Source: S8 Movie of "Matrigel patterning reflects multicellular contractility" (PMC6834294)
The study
The authors seed cultured cells on a soft layer of Matrigel, an extracellular matrix gel, film how the cells and gel rearrange over hours, and compare the recordings with a computational model of cell and gel mechanics.

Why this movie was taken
It is a mechanical puncture experiment. A431 human epithelial carcinoma cells were seeded on Matrigel at 1690 cells/mm2 (about 66% confluency). According to the caption, the layer was punctured 1 h after cell attachment, and a white circle marks the puncture; the paper describes making such wounds through cells and gel with a plastic pipette tip. No drug treatment is mentioned. Single panel, phase contrast with a 10x objective, no fluorescent marker shown: cells appear as bright-rimmed bodies on a grey background. The clock printed at lower right runs from 0.0 to 7.8 h over 47 frames, about 10 min apart. Scale bar 500 µm.

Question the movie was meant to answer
After a sudden puncture, what do the wound boundary and the surrounding cells and gel do over the following hours, if anything?

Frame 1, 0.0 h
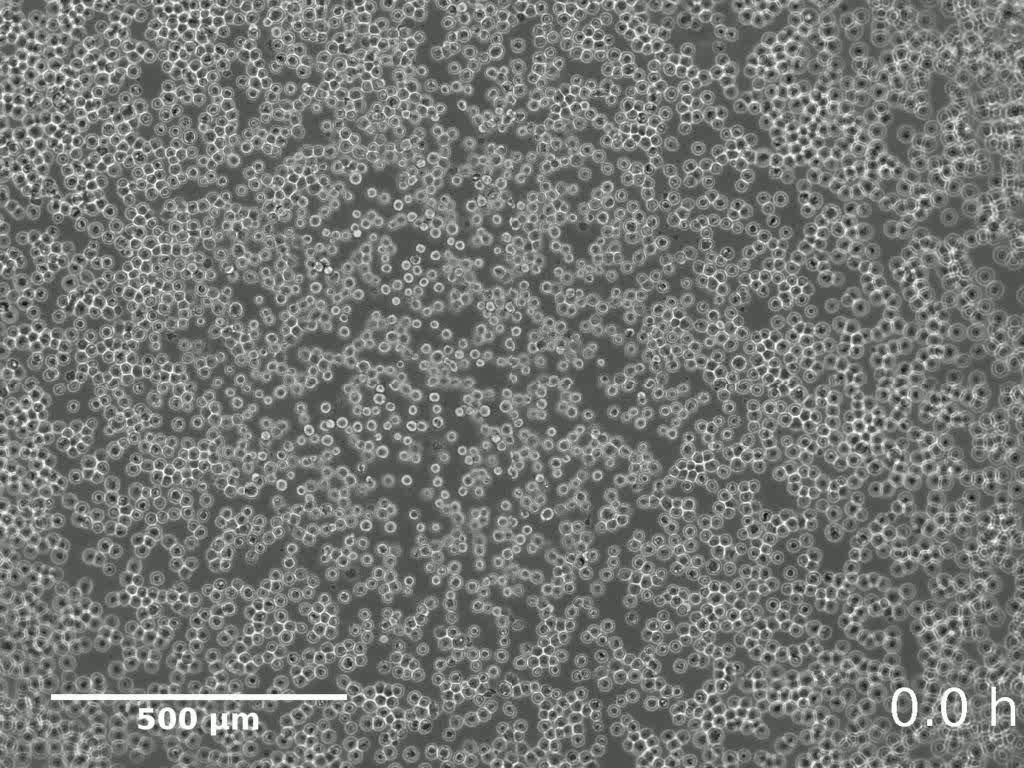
A431 epithelial carcinoma cells sit on soft Matrigel, a laminin- and collagen IV-rich gel, and the two form one mechanical system. In such cultures, cells grip the matrix through integrins, join each other through E-cadherin junctions and pull with actomyosin. Because the gel is compliant and viscoelastic, traction from one cell can displace matrix and carry distant neighbours with it. The puncture will ask how that force is balanced. A hole cut through cells and gel should widen if the sheet is already under tension, close if cells crawl or contract around it, and stay put if little stress has built up or the gel resists.

At this moment the cells look barely engaged with the gel. Nearly all are still round, with phase-bright rims and no evident protrusions, as expected soon after seeding. Many touch in chains and small polygonal clusters whose flattened shared borders suggest early cell-cell adhesion, but bare gel remains between them and no continuous sheet exists. Cells are sparser in the middle of the field and denser around it. They also focus differently there, so the gel surface is probably not flat. I see no cleared wound or marking circle yet, so this frame serves as the pre-puncture baseline.

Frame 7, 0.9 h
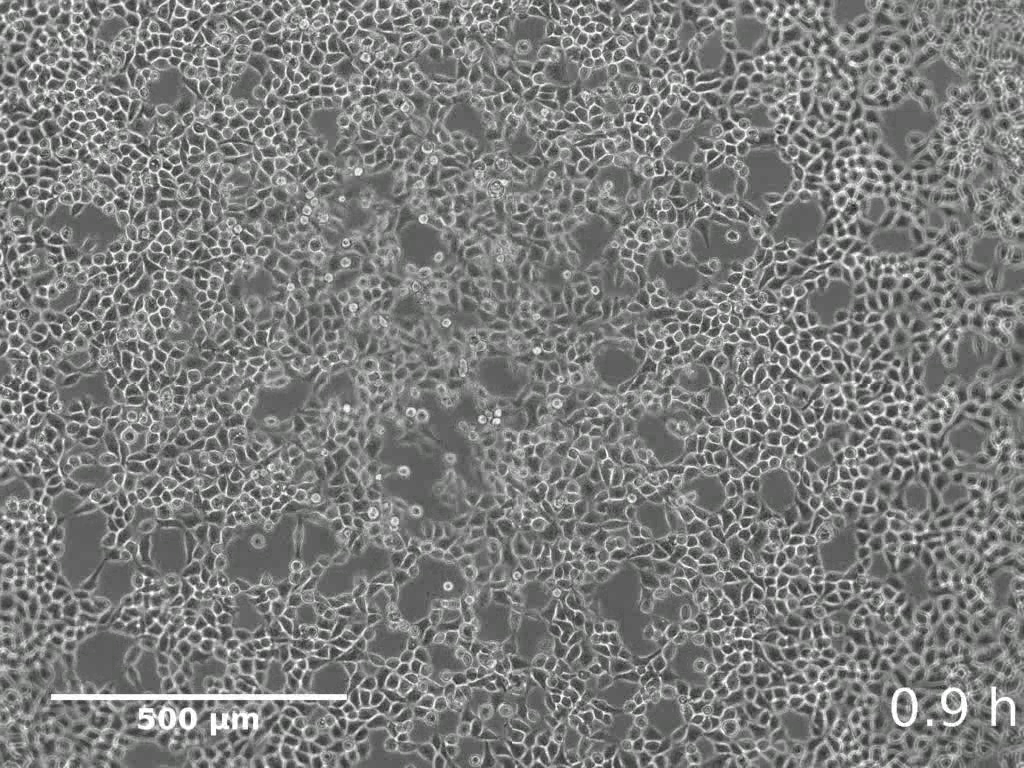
The A431 cells have attached, spread and joined into a nearly continuous, perforated sheet within an hour. Spreading is evident by about 0.3 h and widespread by 0.6-0.7 h: round bodies become flattened polygons with long shared borders, covering much of the formerly bare gel. Integrin binding to laminin probably triggers actin-driven spreading, while cadherin contacts hold neighbours together. Refocusing between 0.6 and 0.7 h exaggerates the apparent suddenness of the change in the centre.

Many bare patches persist near their original positions but now have smoother, rounded margins, and thin cell bridges span several at lower left. This suggests that cells are beginning to pull along their edges, though spreading into corners could also round the gaps. I see no coordinated drift of the sheet, so large-scale gel transport is not yet apparent. The irregular central gap, holding a few unspread cells, overlies an initially sparse region and is not clearly the puncture.

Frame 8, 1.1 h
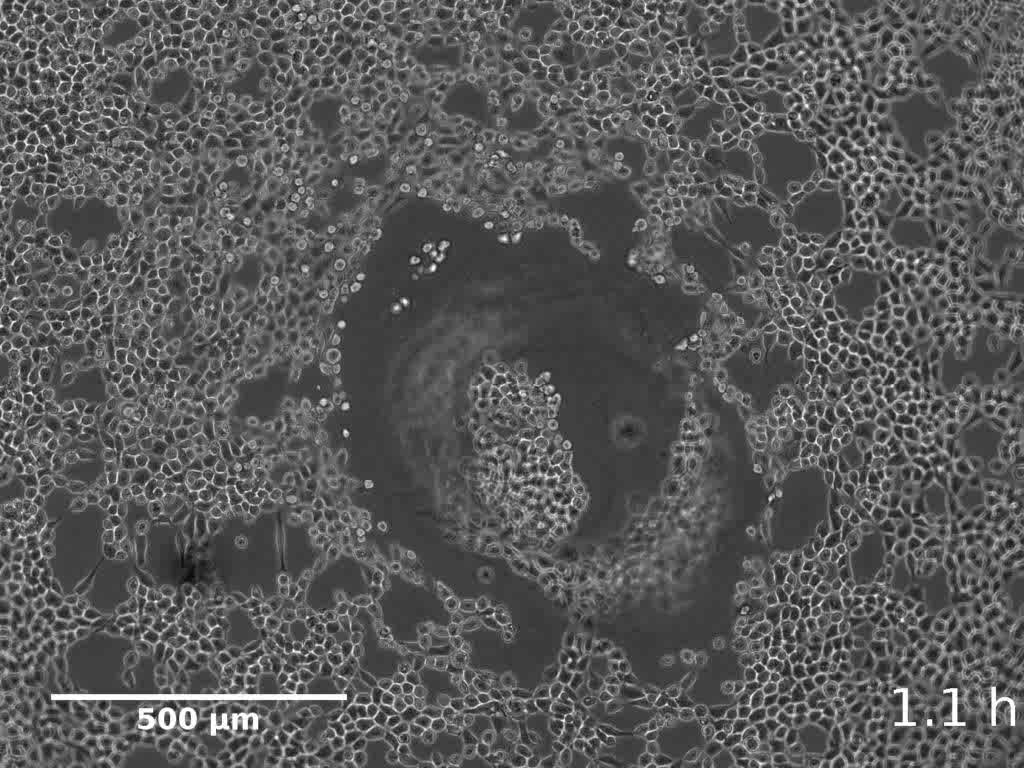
The puncture has now broken the mechanical link between cells and gel, opening a ragged wound roughly 700 µm across within one frame interval. Such speed means tearing by the tip plus any elastic recoil, not crawling. A cohesive island remains inside, flanked by a curved, partly defocused strip on one side and a fainter, more blurred arc on the other, so the gel was probably torn and folded to different heights, with cadherin contacts holding the fragments together. Island cells look smaller and more tightly packed than the spread cells before the cut, as expected if they contract once their anchorage is lost. Many rim cells have rounded up or come loose.

Tissue around the wound has shifted outward on every side, by about 25-55 µm near the rim and progressively less with distance, to roughly 10 µm at the edge of the field. Stored tension released by the cut would produce this graded shift, but so would the tip shoving the gel aside. Only later motion can separate them: continued retraction favours tension. The earlier central gap was indeed not the puncture.

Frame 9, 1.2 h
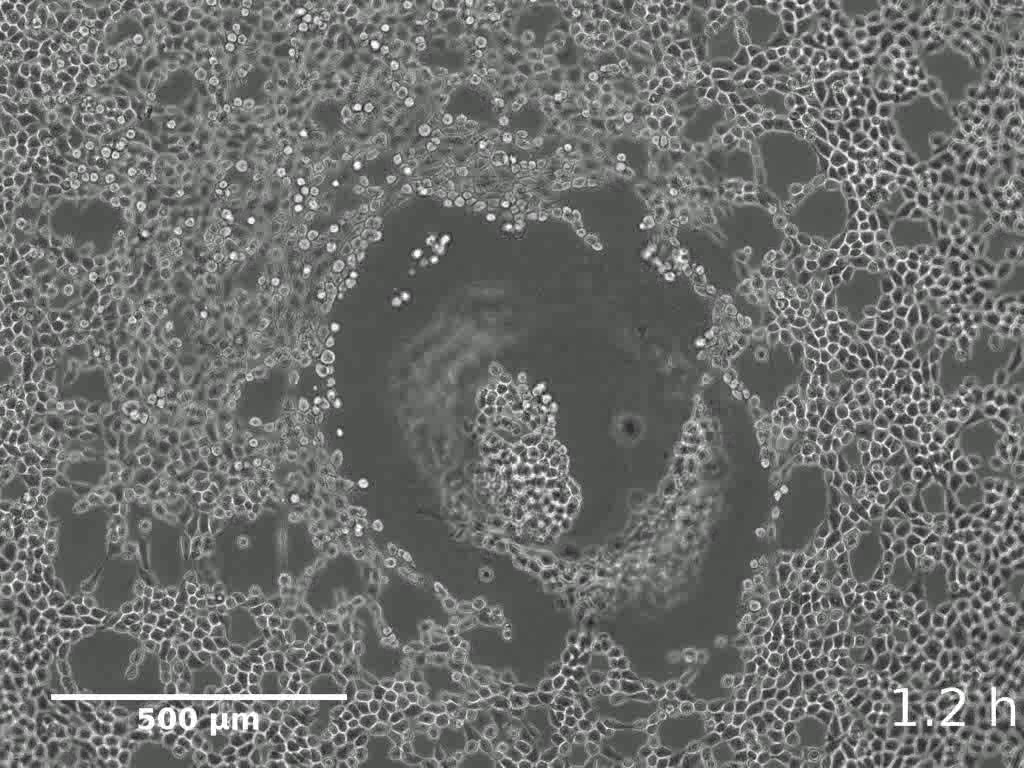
The cut rim keeps retracting outward, now in small steps. Cells on the left and right margins moved roughly 10 µm away from the wound centre, much less than the sudden displacement at the cut itself, while distant gaps barely shifted, so this is not whole-field drift. Gel merely shoved aside by the tip would more likely spring back inward, so the motion modestly favours pre-existing tension, though one small step cannot separate relaxing recoil from active pulling.

Inside the wound, the isolated island pulled in by about a tenth across its width and remains cohesive. Its cells probably shorten through actomyosin contraction now that little surrounding gel resists them, with passive gel recoil also contributing.

More cells at the rim and in the upper-left sheet now appear round and bright. Rim cells may be losing spread contact with damaged gel. In the upper left the sheet itself blurs at the same time, and central cells looked equally bright at 0.6 h before a refocus removed the effect, so there a focus difference is the likelier explanation. The rim shows no crawling or closure yet.

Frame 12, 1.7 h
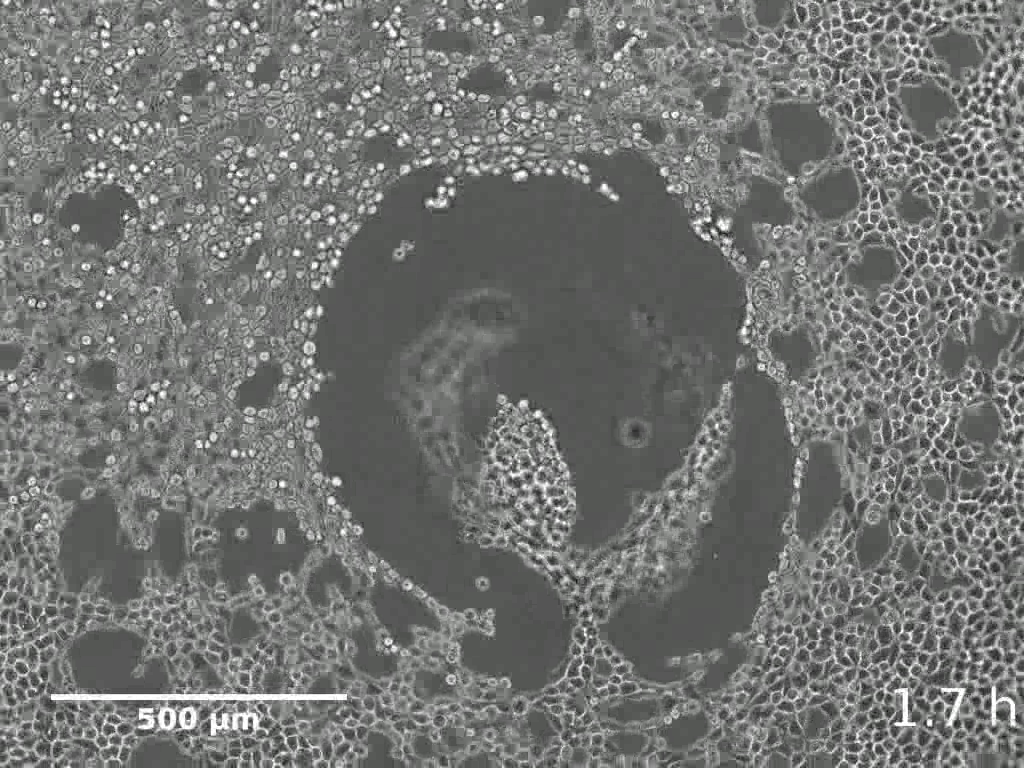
The wound is still opening: it is now about 820 µm across, against 740 µm at 1.2 h. The widening continues frame after frame without clearly slowing, so it is not well explained by a quickly fading elastic recoil. Sustained actomyosin pulling by the surrounding sheet, with the soft gel creeping, is the likelier driver, and springback after a shove by the tip looks less likely still.

The upper rim retreats most, roughly 70 µm, carrying nearby gaps and loose cells inside the clearing with it. Those loose cells probably ride on gel. Tissue between the wound and a left-hand gap shortens, and upper rim cells pack into rows along an increasingly smooth edge.

The lower margin moves least. The island shortens further and the curved strip narrows, both still tethered through a cell bridge there. On the island's other flank the blurred arc also narrows and shows a cell-like mottled texture, so it is probably a second flap of cells on folded gel that is contracting too. Upper-left cells look brighter still, but that part of the sheet is out of focus, so rounding there is not established. I see no rim cells crawling inward.

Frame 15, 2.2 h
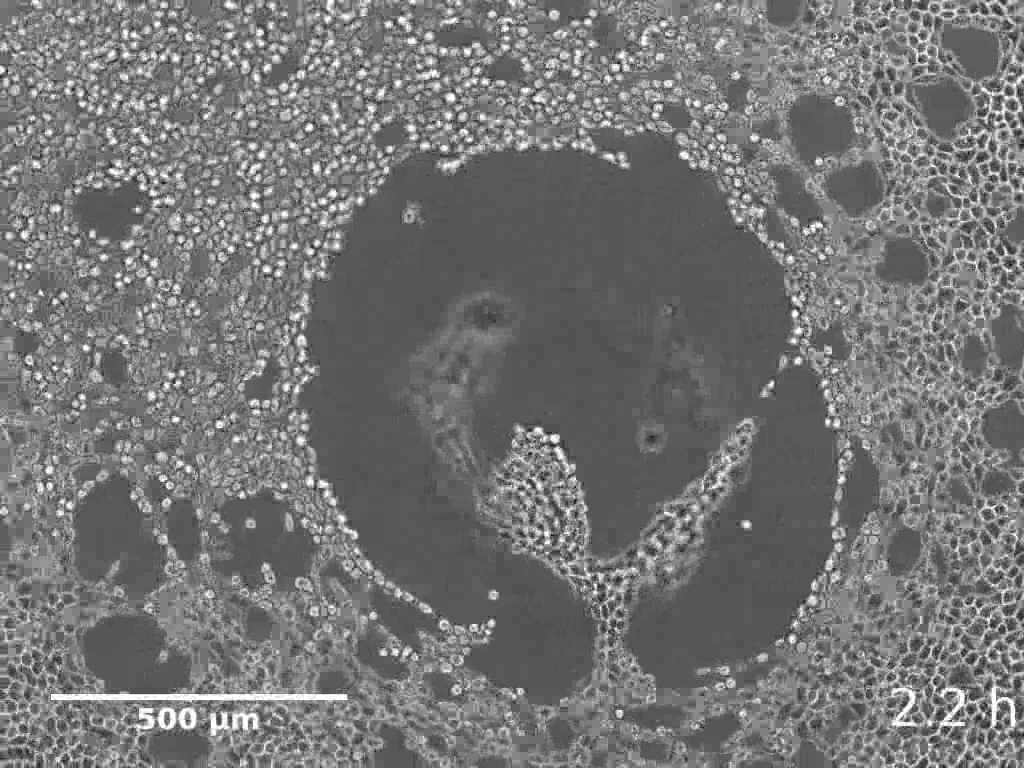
The sheet and its gel are still pulling away from the cut, at an undiminished pace: the wound now spans about 900 µm, another 80 µm in half an hour. That constancy supports ongoing actomyosin contraction on a creeping gel over passive recoil alone.

The retreat compacts the surrounding tissue. Once a shift shared by distant gaps is subtracted, all sides recede, by roughly 45 µm on the right, 40 µm on the left and 35 µm above. A small gap just behind the right rim nearly closes, and a larger one narrows into a slit. Cells there pack into a dense band, while those farther right stay spread. Even the lower rim now recedes slightly.

The island shortens further and the curved strip tapers, its upper tip now ending a short way from a few cells left near the right rim; no link across that space is resolved. Both remain tethered below, their cohesion probably cadherin-based.

Bright cells now fill most of the upper left. Crowding or weakened attachment could round them, but a raised gel surface would also brighten them, as focus did in the centre earlier. No crawling closure is evident.

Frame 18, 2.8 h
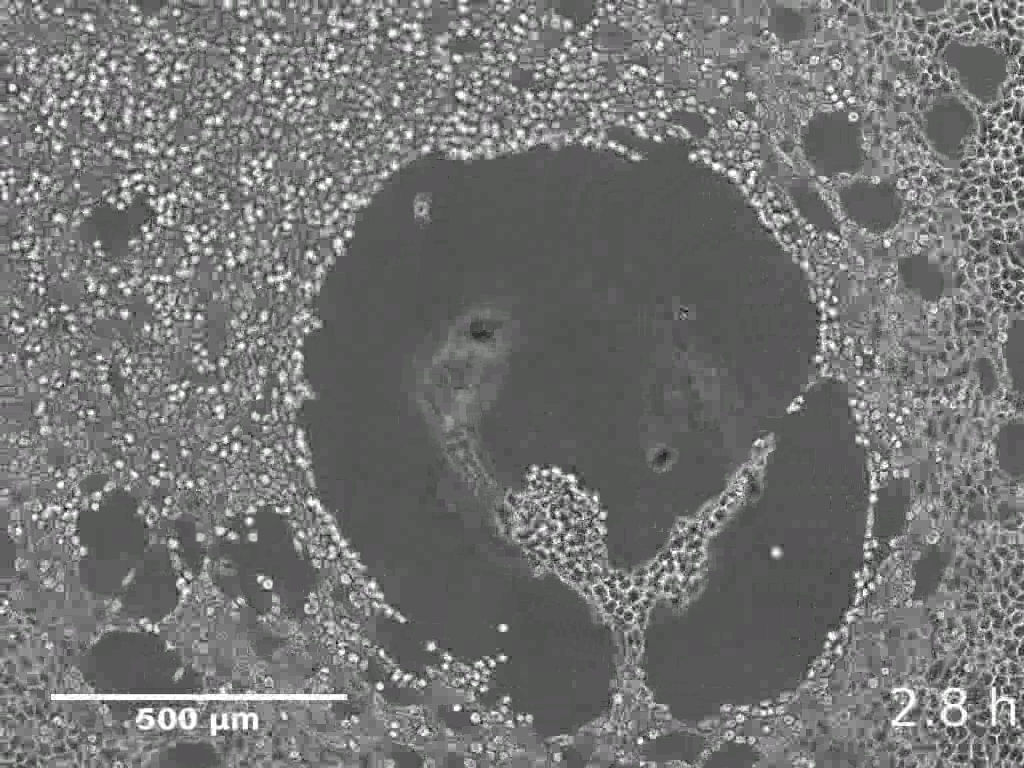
The cell-gel sheet keeps pulling the wound open, but more slowly: it widens by roughly 50 µm, to about 950 µm, against 80 µm over the slightly shorter previous interval. Distant gaps all share a common shift; relative to it the right rim moves outward most and the lower rim clearly, the upper less, while the left barely does. Contraction may be meeting growing resistance from the compacting tissue and gel.

Gaps beside the left rim and in the upper left close or shrink, as crowding would predict. The upper rim also smooths as ragged cell groups merge into it.

The lower rim now recedes faster, stretching the cell bridge that tethers the island. The bridge lengthens and its cells elongate along it, evidence of tension across their junctions. The island meanwhile shortens and rounds into a compact clump, probably by its own contraction. The blurred arc beside it draws out into a streaked strand that joins the island's outer flank, so the island is probably pulled from a third side as well. At lower left, a thin cell strand gives way, merging a slit-like gap with the wound. No rim cells crawl inward.

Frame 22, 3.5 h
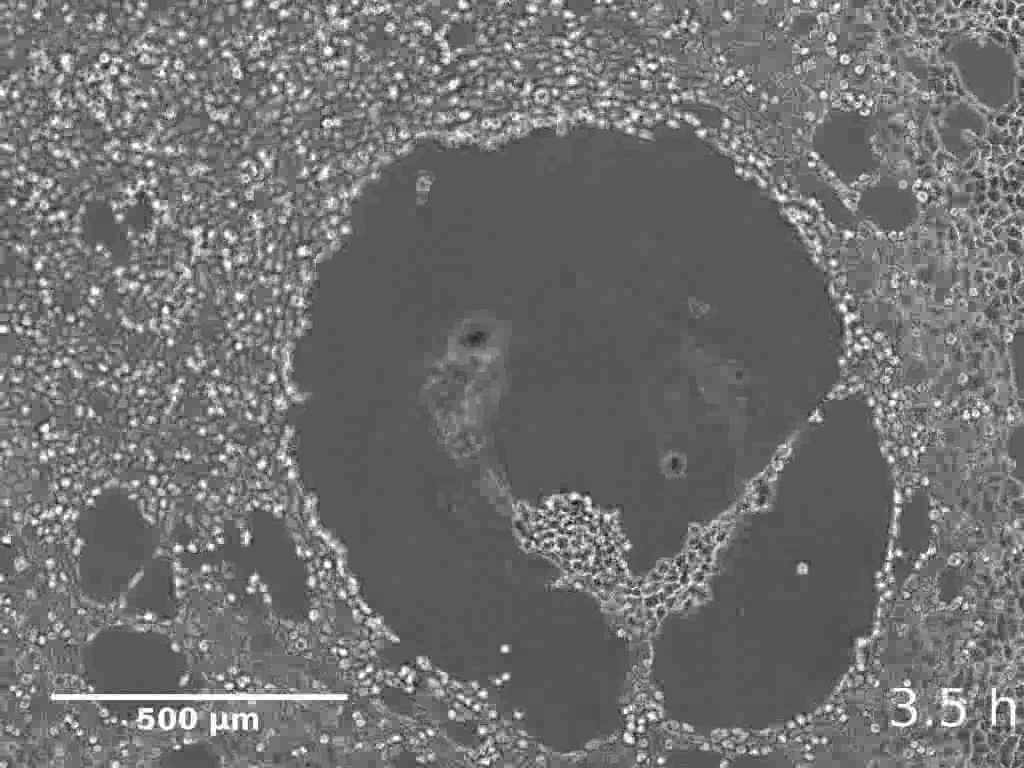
The surrounding sheet and gel continue to pull the wound open: it now spans about 1,030 µm, roughly 70 µm wider in 0.7 h, so the slower pace has held rather than fading out. All sides retreat, including the previously stalled left, and the right rim goes furthest. Gaps behind the right rim shrink or close, a left-hand gap splits into two small ones, and upper rim cells align in rows along the edge, as expected if tissue compacts behind it. An uncut gap beyond the upper-right rim does the opposite: it has grown by about a third in 0.7 h while its neighbour shrinks, so the sheet is opening holes it was never cut for.

The strip inside the wound is tethered at both ends. A thin strand, plain from about 3.2 h, links its upper tip to the right-rim cells, so a fine link probably spanned the apparent break at 2.2-2.8 h. The strip lengthens, narrows and straightens, evidence of tension, while the lower bridge thins. On the island's other side the blurred arc gathers into a separate cell mass, joined to the island by a short streaked strand. The island flattens and is drawn toward the bridge, so outside pull now reshapes it alongside its own contraction. No rim cells crawl inward.

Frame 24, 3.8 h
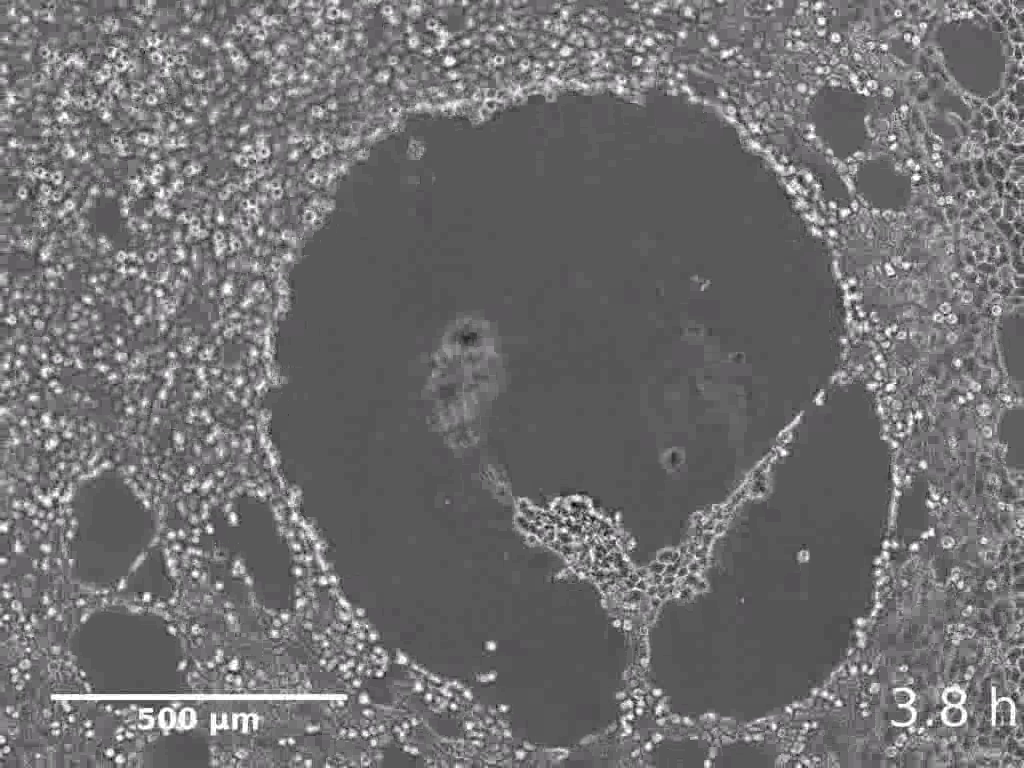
The surrounding sheet and gel are still retracting. The wound widens by about 35 µm in 0.3 h, to roughly 1,060 µm, matching the preceding pace. This steadiness again suggests continuing actomyosin contraction, with the gel yielding by creep or slip. Once the upward and leftward shift shared by distant gaps is subtracted, the upper and left rims move outward most and the lower rim only slightly.

The retreat continues to crowd tissue behind the edge: in the upper left, the nearer of the two small gaps closes. The uncut gap beyond the upper-right rim keeps widening. A loose cell clump inside the upper-left rim keeps pace with that rim, whereas the defocused cell mass beside the island barely follows. The clump is probably attached to a thin gel margin dragged by the sheet, and the cell mass is not.

The right-hand strip draws into a longer, thinner and straighter strand near the rim, so its remaining cell contacts probably carry more tension. The island flattens further and slopes into the junction of strip and bridge, which both still hold. The streaked strand on its other flank now ends a short distance from the cell mass, so that third link is thinning. No rim cells crawl inward.

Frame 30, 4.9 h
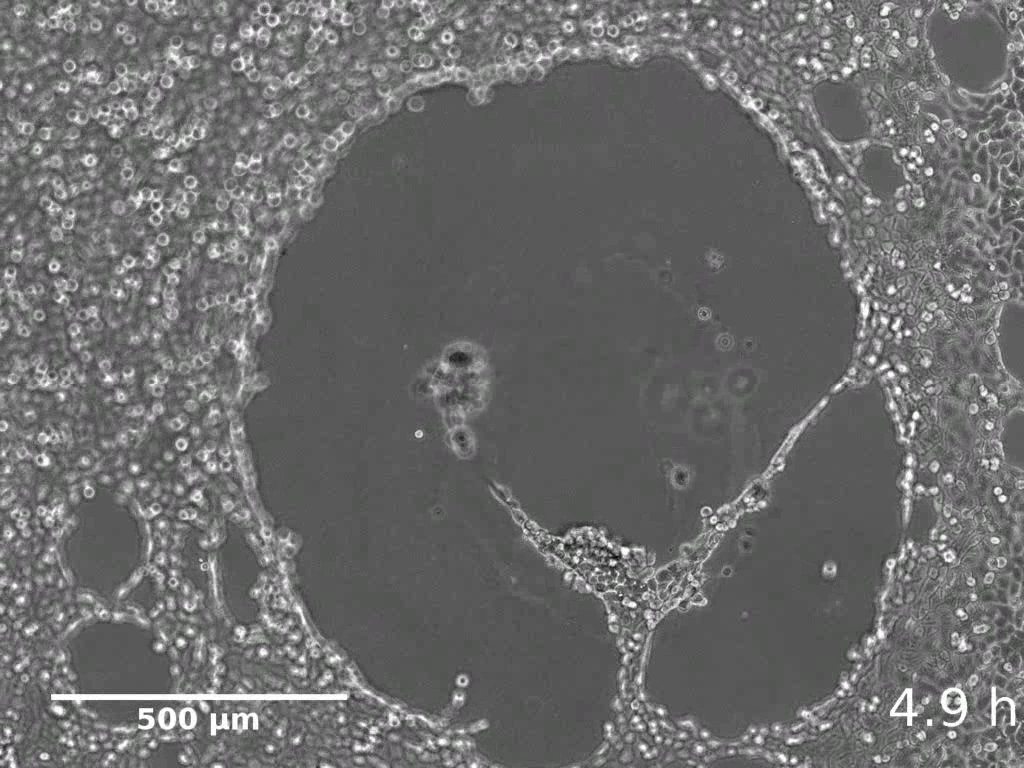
The sheet and gel are still retracting, but the left-right span grows more slowly: it widens by about 70 µm in 1.1 h, to roughly 1,130 µm, against about 100 µm/h before. Most retreat is now upward, where the rim recedes by about 70 µm, so the opened area still grows nearly as fast as before. Behind the rim the last small upper-left gap closes and the elongated gap beside the left rim narrows, with cells along both borders drawn into smooth, elongated rows. A contractile actin cable could align them, but so could stretch around the opening. The uncut gap beyond the upper-right rim grows by about another third and becomes smoothly rounded. It has roughly tripled in area since 1.2 h, so the same pull opens larger gaps without a cut.

The loose clump inside the upper-left rim is hauled outward faster than the rim and nearly reaches it, supporting a shortening gel margin beneath it.

The island is drawn toward the bridge while its opposite tip stays almost in place, pulling out a long tapering tail. The tail points straight at the neighbouring cell mass, now a compact ball with a small bud, to which it was visibly joined earlier. A fine strand probably still links them. The right strand lengthens and its cells elongate, but both tethers hold. No rim cells crawl inward.

